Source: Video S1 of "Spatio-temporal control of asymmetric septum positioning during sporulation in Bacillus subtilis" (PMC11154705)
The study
When starved, B. subtilis forms spores, dividing near one pole with an asymmetric septum that separates a small forespore from a larger mother cell. The authors study how the septum site is chosen, focusing on SpoIIE, a membrane protein needed for this division, and RefZ, a DNA-binding protein.

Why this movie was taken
To follow both proteins over time in the same living cells. Strain IB1823, in a sporulating culture, makes RefZ-mGFP (green) and SpoIIE-mScarlet (red), each from its native promoter. The single panel is a fluorescence overlay of the two signals, with no membrane or DNA marker and no phase contrast. Nine images were taken 10 min apart, about 80 min in all; the file repeats frames. The time since sporulation began is not stated for the first image. No clock or scale bar is visible in the frames seen.

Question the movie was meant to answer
Where are RefZ and SpoIIE in sporulating cells, and how do their positions and timing compare?

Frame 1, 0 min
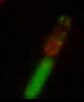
Starved *B. subtilis* cells activate Spo0A, which moves FtsZ-based division from midcell to near a pole and raises SpoIIE and RefZ production. SpoIIE, a membrane phosphatase, joins the polar FtsZ ring; after septation it helps activate σF in the forespore. RefZ binds DNA motifs around the chromosome origin. Because the origins are drawn to the poles, RefZ is placed where it can influence FtsZ, helping to time and position the septum. This movie asks when and where the two proteins gather in the same cell.

Two rods, apparently neighbours end to end, are in different states. The upper cell has concentrated SpoIIE in a broad zone at the end facing its neighbour, with weaker signal along its length, while RefZ forms a small focus at the opposite pole, as expected if it sits on a pole-anchored origin. A fainter mixed spot borders the SpoIIE zone. That zone could be membrane around a developing forespore or SpoIIE gathering before division; without a membrane marker, I can't tell.

The lower cell is filled with diffuse RefZ-mGFP and shows little SpoIIE, but already has a faint SpoIIE patch just inside the pole facing its neighbour, two to three times the level along its body. It could be early assembly at a polar division site, though the neighbour's glow may add to it. The diffuse RefZ may mean an earlier stage, but RefZ in excess of its DNA sites or cleaved mGFP could look the same.

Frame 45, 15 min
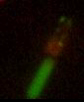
The upper cell keeps SpoIIE concentrated at the end facing its neighbour, and RefZ now forms a clearer compact focus at the inner edge of that zone. The SpoIIE zone dims but stays broad rather than tightening into a band, which slightly favours SpoIIE already held in forespore membrane over a ring still assembling. If so, the bordering RefZ focus lies about where the septum would be. It could mark RefZ near the division machinery or on an origin close to it, and it sharpens in place with no visible travel from the far pole, where the other RefZ focus persists.

SpoIIE along the rest of this cell weakens by 5 min. FtsH degrades SpoIIE that is not protected in the forespore (PMC4714977), but bleaching could contribute.

The lower cell still holds diffuse RefZ without foci, about 15% dimmer than at the start, while the upper cell's RefZ foci hold steady. Its faint SpoIIE patch near the neighbour persists at 5 min but hardly stands out by 15 min, when SpoIIE signal rises slightly along the whole cell. The background rises too, so I wouldn't read this as new synthesis or as loss of the patch.

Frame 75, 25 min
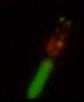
RefZ stays in compact foci at both ends of the upper cell, so it is probably anchored, on DNA near an origin or at the division machinery. At the far pole its focus is tighter, and a paler focus carrying both signals is now clearer beside it. The pair lies across the cell's width, as two edges of a ring would look in optical section, though two origin-bound clusters would fit too.

SpoIIE remains concentrated at the end facing the neighbour but becomes patchy and now extends past the RefZ focus toward midcell. This weakens my earlier placement of that focus at the septum: it now sits within the SpoIIE zone. Patchy SpoIIE could be membrane clusters around a forespore, but no closed outline shows. The background also drops, so I wouldn't read the stronger contrast as new protein.

The lower cell keeps diffuse RefZ. Its SpoIIE patch stands out again just inside the pole facing its neighbour, where it was at the start, and is slightly stronger. Its return to the same place makes a real, slowly filling SpoIIE site more likely, though light from the neighbour could still add to it.

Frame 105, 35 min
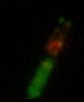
SpoIIE in the lower cell remains gathered near the pole facing its neighbour. The patch stays in place, set slightly in from the pole and against one side of the cell, no brighter but better defined. A deeper gap separates it from the upper cell's SpoIIE, so overlap from the neighbour, which I allowed earlier, is now less likely. This position would suit early assembly at a polar division site, but SpoIIE doesn't yet span the width as a band.

Diffuse RefZ dims by about a quarter along most of this cell, which makes the patch stand out. The dimming is smaller at the two polar regions, leaving RefZ there some 15–20% above the level between them, as blurred zones rather than foci. This is the first sign in this cell that RefZ may be held near its poles, on origin DNA or at division sites. Bleaching, focus drift or protein turnover could explain the general loss.

In the upper cell, SpoIIE condenses into a compact core beside the persistent RefZ focus, while its extension toward midcell thins. Retention in a forespore remains plausible, but the filled core shows no membrane outline. The far-pole RefZ foci persist, somewhat dimmer.

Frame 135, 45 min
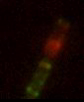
The lower cell now shows RefZ in discrete polar foci, which resolve where RefZ was already slightly enriched at 35 min and suggest it is held on DNA or at the division machinery. Its diffuse RefZ halves between the poles in one imaging step, leaving a focus near the pole facing its neighbour, two foci across the width near the other pole, and a fainter one along the side. The far-pole foci are no brighter than that region was before, so loss of the haze has mainly unmasked them, and recruitment can't account for the lost signal. Turnover or leakage are possible. RefZ also dims by about a quarter in the upper cell, so bleaching, display or exposure probably exaggerates the drop.

SpoIIE in the lower cell now spans most of the width as a short band, with the RefZ focus at one end. This strengthens the case for a polar division site, though it doesn't show a finished septum. At most a trace of SpoIIE accompanies the far-pole RefZ foci.

The upper cell keeps its SpoIIE core, but its adjacent RefZ focus is barely distinguishable. Raised background makes SpoIIE's apparent spread unreliable.

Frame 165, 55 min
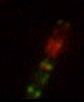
RefZ in the lower cell concentrates further at both poles. The two foci across its far end brighten while the haze between them and midcell thins, so unmasking alone no longer explains them, and recruitment onto origin DNA or division machinery becomes more likely. The upper cell's far-pole pair also sharpens, however, so focus or display may contribute.

Near its neighbour, the lower cell's SpoIIE strengthens within the short band. RefZ is brightest at one end of the band and now weakly visible toward the other, as a ring seen edge-on might look. SpoIIE lies slightly toward midcell, but channel misalignment could produce so small an offset. RefZ pairs at both poles would fit the known assembly of Z-rings at both ends, or an origin at each. SpoIIE is strong only near the neighbour, but weak SpoIIE now also shows at both far-pole RefZ foci. SpoIIE can join division machinery near one or both poles before septation (PMC4714977), so the near pole may be favoured without being the only site.

The upper cell retains its SpoIIE core, and the adjacent RefZ focus is faintly visible again, so its near-loss at 45 min was probably not true disassembly.

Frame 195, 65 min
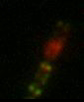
RefZ in the lower cell now forms a pair at the pole facing its neighbour, matching the pair at its far pole. Its weaker side there has condensed into a second focus, so the two flank SpoIIE across the cell's width. This supports the edge-on ring I suggested at 55 min, though two origin-bound clusters still fit. SpoIIE lies between them and slightly toward midcell, the same offset as before. It could be spreading onto a growing septum, but the RefZ foci haven't clearly drawn together, so I see no constriction.

The RefZ haze between the poles breaks into faint spots, and SpoIIE rises along the cell body and at both far-pole RefZ foci. The background became less red, so a raised background doesn't explain this SpoIIE. It is probably gathering at a second potential division site, as other sporulating cells do to a limited extent (PMC4714977), but it remains about twice as strong near the neighbour.

In the upper cell, SpoIIE is a smoother, filled oval and the adjacent RefZ focus is lost again. The far-pole RefZ pair also dims, so focus or display may contribute.

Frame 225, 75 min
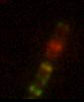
RefZ and SpoIIE in the lower cell now share one continuous band across the pole facing its neighbour. RefZ has filled the gap between its two foci and the SpoIIE there now overlaps it. This favours a division-associated ring or disc over two separate origin clusters. The band's ends haven't clearly moved together, so its filled centre could be an ingrowing septum or simply a ring at another focal depth. SpoIIE's earlier midcell offset has largely gone, so my suggestion that it was spreading onto a growing septum loses support.

At the far pole the RefZ pair persists, and so does the weaker SpoIIE at both of its foci, neither gaining nor fading. A second SpoIIE site is therefore held there but hasn't grown into a band like the one near the neighbour, which fits one pole being ahead or favoured.

In the upper cell, SpoIIE dims at the end facing its neighbour and stays strongest on the midcell side. It may be redistributing within forespore membranes, but with no membrane outline, focus drift is as likely. RefZ remains at the far pole, more clearly on one side.

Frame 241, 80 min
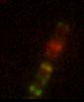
Neither cell visibly changes. The lower cell keeps its shared RefZ-SpoIIE band near its neighbour and its RefZ pair at the far pole, while the upper cell keeps its SpoIIE oval and faint far-pole RefZ. The file is repeating the 75 min exposure, so this frame doesn't show that the band is stable or that division has stalled.

The movie therefore ends with RefZ at both poles of the lower cell, a strong SpoIIE band at one and weaker SpoIIE at the RefZ foci of the other, consistent with one division site being favoured while a second persists. Near the neighbour, SpoIIE's patch was recognisable from the start, before discrete RefZ foci, although diffuse RefZ could have hidden earlier ones. At the far pole RefZ foci appeared before clear SpoIIE, so the order of recruitment remains open. The upper cell's SpoIIE, concentrated without comparable RefZ, may belong to a later stage, with SpoIIE kept in a forespore after RefZ leaves. Without a membrane marker, neither cell can be shown to have completed its septum.

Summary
In starved *B. subtilis*, polar FtsZ assembly recruits SpoIIE, while RefZ binds DNA motifs near chromosome origins and influences FtsZ. The upper cell holds SpoIIE at the end facing its neighbour throughout: broad at 0 min, patchy at 25 min, and a compact core or oval from 35 min. A RefZ focus beside it is clear at 15–35 min, then faint or lost, while a far-pole RefZ pair persists. This would suit SpoIIE retained in a forespore, but no membrane outline proves one.

The lower cell starts full of diffuse RefZ, with a faint SpoIIE patch already near the neighbouring pole. The patch is better defined at 25–35 min and spans most of the width by 45 min. Diffuse RefZ falls from 25 to 55 min, slightly sparing both poles at 35 min and leaving foci there by 45 min. RefZ flanks SpoIIE at 65 min and shares its band by 75 min, probably a division ring or disc. Weaker SpoIIE joins both far-pole RefZ foci at 55–65 min and stays. The 80 min frame repeats the 75 min exposure. Completed septation isn't shown.

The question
The movie answers partly. RefZ occupies both polar regions of each cell at some stage, often as paired foci across the width, while SpoIIE is strong at one. Colocalisation is best in the lower cell's band at 75 min; at 65 min SpoIIE still lies between the RefZ foci. Near the neighbour, SpoIIE's patch is recognisable from 0 min and discrete RefZ only at 45 min, but bright diffuse RefZ could have hidden earlier foci. At the far pole RefZ foci (45 min) come before clear SpoIIE (55–65 min), so recruitment order is unresolved. The upper cell from 45 min shows SpoIIE with little adjacent RefZ, consistent with RefZ leaving first; polar RefZ foci are reported to fade around polar division (PMC6657595). Two cells, without membrane, DNA or FtsZ markers, cannot establish a general sequence.

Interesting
1. Diffuse RefZ between the lower cell's poles falls by roughly three-quarters in 30 min (25–55 min), fastest at 35–45 min, when it halves. Regulated turnover, or leakage from a damaged cell, could explain it. I'm fairly sure of a loss, but not of its size, because RefZ also dims by about a quarter in the upper cell at that step. Fixed-exposure imaging with a viability dye, plus protease mutants and immunoblots for cleaved mGFP, would test this.

2. Both cells favour SpoIIE at the poles facing each other. If they are sisters, these are their new poles, so pole age could bias site choice; but the pole is thought to be chosen at random (PMC4714977), and one pair could match by chance. Lineage tracking through many sporulating pairs would tell.

3. RefZ's far-pole pairs end closer to the SpoIIE site: by roughly a fifth in the upper cell (0–80 min), and somewhat less in the lower (45–80 min). RefZ could be moving inward, but movement in both cells makes shrinkage or tilt plausible. My confidence is low. Membrane and origin markers with z-stacks would separate these.

